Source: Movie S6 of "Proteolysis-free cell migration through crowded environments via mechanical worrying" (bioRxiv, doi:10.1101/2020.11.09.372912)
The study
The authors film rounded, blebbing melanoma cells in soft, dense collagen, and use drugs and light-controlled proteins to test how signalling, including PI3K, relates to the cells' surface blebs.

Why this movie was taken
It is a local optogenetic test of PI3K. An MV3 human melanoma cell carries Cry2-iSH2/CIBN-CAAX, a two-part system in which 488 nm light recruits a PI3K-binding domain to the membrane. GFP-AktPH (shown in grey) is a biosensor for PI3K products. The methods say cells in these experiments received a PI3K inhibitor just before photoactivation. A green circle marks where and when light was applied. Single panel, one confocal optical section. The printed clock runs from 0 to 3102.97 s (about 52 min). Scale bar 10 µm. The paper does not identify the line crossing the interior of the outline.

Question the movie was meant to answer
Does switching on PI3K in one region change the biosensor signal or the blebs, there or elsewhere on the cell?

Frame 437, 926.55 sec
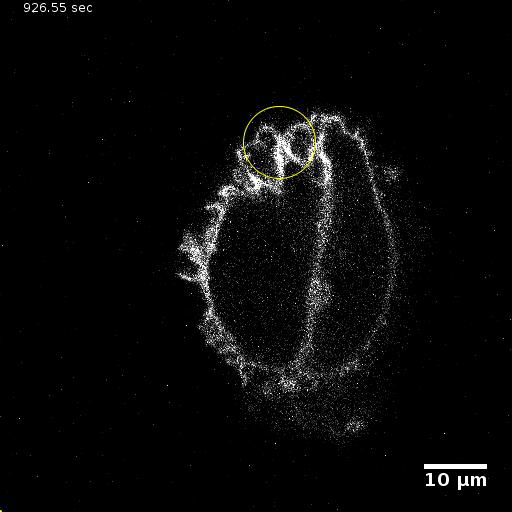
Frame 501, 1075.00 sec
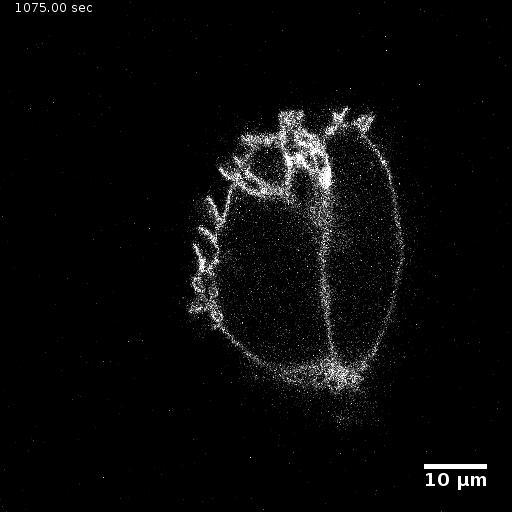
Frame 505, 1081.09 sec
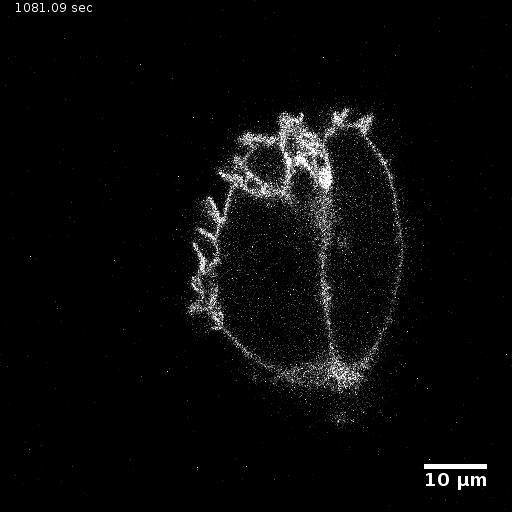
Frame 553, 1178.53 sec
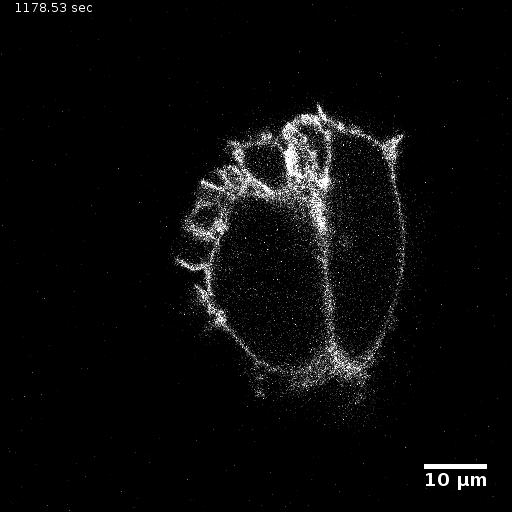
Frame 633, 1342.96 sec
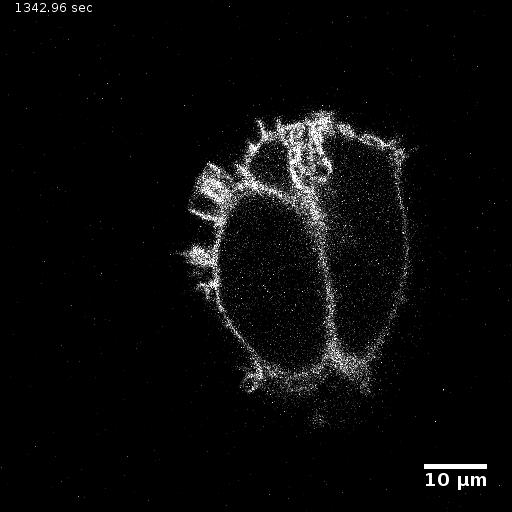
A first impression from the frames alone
One bleb beside the light becomes a long-lived extension of the apparent neighbouring cell. Frames: a 7-8 µm bleb at about 805 s opens into this compartment and becomes a dome by about 843 s. Unlike flank blebs, which retract in about a minute, it is not withdrawn. The compartment's top stays several micrometres higher than at the start until about 1620 s, then lowers and rounds by 1915-2600 s. The start is visible before the acquisition gap at 1061-1075 s, so that shift did not cause it. Inference: either PI3K products or activated Cry2 at the edge of the mark stabilised the bleb, or the adjoining cell moved into space next to a changed partner. This would convert a transient bleb into a sustained, directed protrusion.

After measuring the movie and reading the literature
Cell edge beside the light extends for minutes
In one filmed pair of melanoma cells, while light was used to switch on PI3K at one end, the edge of the apparently separate neighbour just outside the light mark rose about 7-8 µm in small steps, one of them a large bleb that was mostly withdrawn, and sank back after the light ended; what caused it is untested.

Cause cannot be tested here: this is one cell pair, with no unlit control, 3D data or separate labels. What can be seen is this. Two apparently adjoining melanoma cells share a contact line, and light falls on the left partner's upper end, a few micrometres from the right partner's top. The first reader proposed that one bleb on the right partner became a long-lived extension. There is an extension, but it is not the work of one bleb.

Before light the right top is still (trace SD about 1 px). About 3.6 minutes after light starts, the edge nearest the mark begins to rise; edges 7-8 µm away follow two to three minutes later, and one 11 µm away does not rise before the gap. By the end of light the near edge is 7-8 µm higher. The right flank hardly moved, but the left flank moved out about 2 µm and the right bottom rose about 2 µm, so sliding or tilting of the pair may contribute. The named bleb is real and leaves a dome, yet 4.7 µm of rise at 5.6 µm from the mark preceded it, and it kept only 0.08-0.35 of its height. Three of about seven bleb groups on this top under light kept at least 0.15 in some column; left-flank events kept a median 0.04 (n=22), but one kept 0.31. After the light, none of 44 column-events kept more than 0.10.

Between 1060.7 and 1075 s the section changes, and the right part of the top jumps 5.6-7.1 µm at once. The wide dome seen later is therefore partly a different slice. The tip itself is high on both sides of the gap and sinks from about 1450 to 2300 s.

AktPH brightened at the rising edge and not on the same cell's flank, and interior signal fell in both compartments during light. Against a simple PI3K account, signal inside the light circle barely rose, and the top stayed bright after the edge had mostly sunk. Overlapping bleb walls inflate the edge signal, and 200 µM inhibitor was present. That PI3K products spread and reshaped the nearest edge is my inference, about 0.4.

The paper reports larger nearby blebs. Fig. S8 shows what appears to be this bleb outside the circle without comment, then skips to the rounded recovery. PI3K stabilising melanoma leader blebs is published (PMC13364714). What is left is one case outside the lit area, in a possible second cell: worth a labelled-doublet 3D test, not a finding by itself.

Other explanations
1. Pair rearrangement (about 0.3): the right cell slides up and lengthens along the contact. For: section centroid up several µm, right bottom up 1.7-2.2 µm, left flank out about 2 µm, contact line tilting. Against: the right shoulder at 11 µm hardly moved before the gap. Deciding test (labelled doublets, unlit controls) cannot be run here.
2. Change of optical section (about 0.15 for the pre-gap rise; likely for most of the post-gap widening). For: jumps at 499-502 and 517-526, lower blebs fading, section area changing about 25%. Against: before the gap the change is local, stepwise and joined by visible blebs. Needs 3D data.
3. Light or Cry2 effect independent of PI3K products, or phototoxicity (about 0.15). For: 200 µM PI3K inhibitor was added just before light; circle signal nearly flat. Against: reversible, with AktPH rising at the same edge. Needs a no-Cry2 control movie, which is not supplied.
4. One bleb turned into a stable protrusion, as first written (below 0.1, a sub-case of the best explanation). Against: most of the rise preceded it, it kept 0.08-0.35 of its height, and 2 other bleb groups kept comparable fractions.

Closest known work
Nearest opened: PMC13364714. EGF-PI3K signalling stabilises leader blebs in confined melanoma cells (transient <1 min, leader >25 min); PIP3 and Rac sit at the bleb rear, and activating EGFR or Rac at the tip makes the bleb retract. Same: PI3K and long-lived blebs in melanoma. Differs: confined cells, no local PI3K recruitment, no partner cell. Left as new here: a reversible, stepwise rise outside the lit mark, in a possible second cell, n=1.
Source preprint (opened): same cell and movie; PI3K light enlarges nearby blebs; does not measure what remains after a bleb or outside the mark.
PMC3989058 (opened): review; bleb stabilisation without significant retraction gives forward movement; switching between blebs and lamellipodia. No PI3K light.
Abstract openings only: PMC4328143 (stable-bleb cells from raised contractility); PMC4029798 (PA-Rac1 light, reversible lamellipodia in PC-3 cells, PI3K role); PMC6147862 (Cry2/CIBN Opto-PI3K, EMT).

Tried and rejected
Ray-based outline cut off the dome; dropped. Watershed outline leaked along bleb walls, so its areas and centroids are used loosely. Inner-edge traces at x=342-350 sometimes lock on an internal patch after frame 502, so post-gap values come from x=358. Events with false bases (heights near 20 µm) and those at 511-520 straddling the section change were rejected. Image shift was tested: 499 to 502 registers at only -0.1, -3.6 px, so shift does not explain the jump. The claim that flank blebs behave differently was tested and holds only as a difference of medians; ranges overlap. A rise of sensor signal inside the light circle was looked for and is slight.

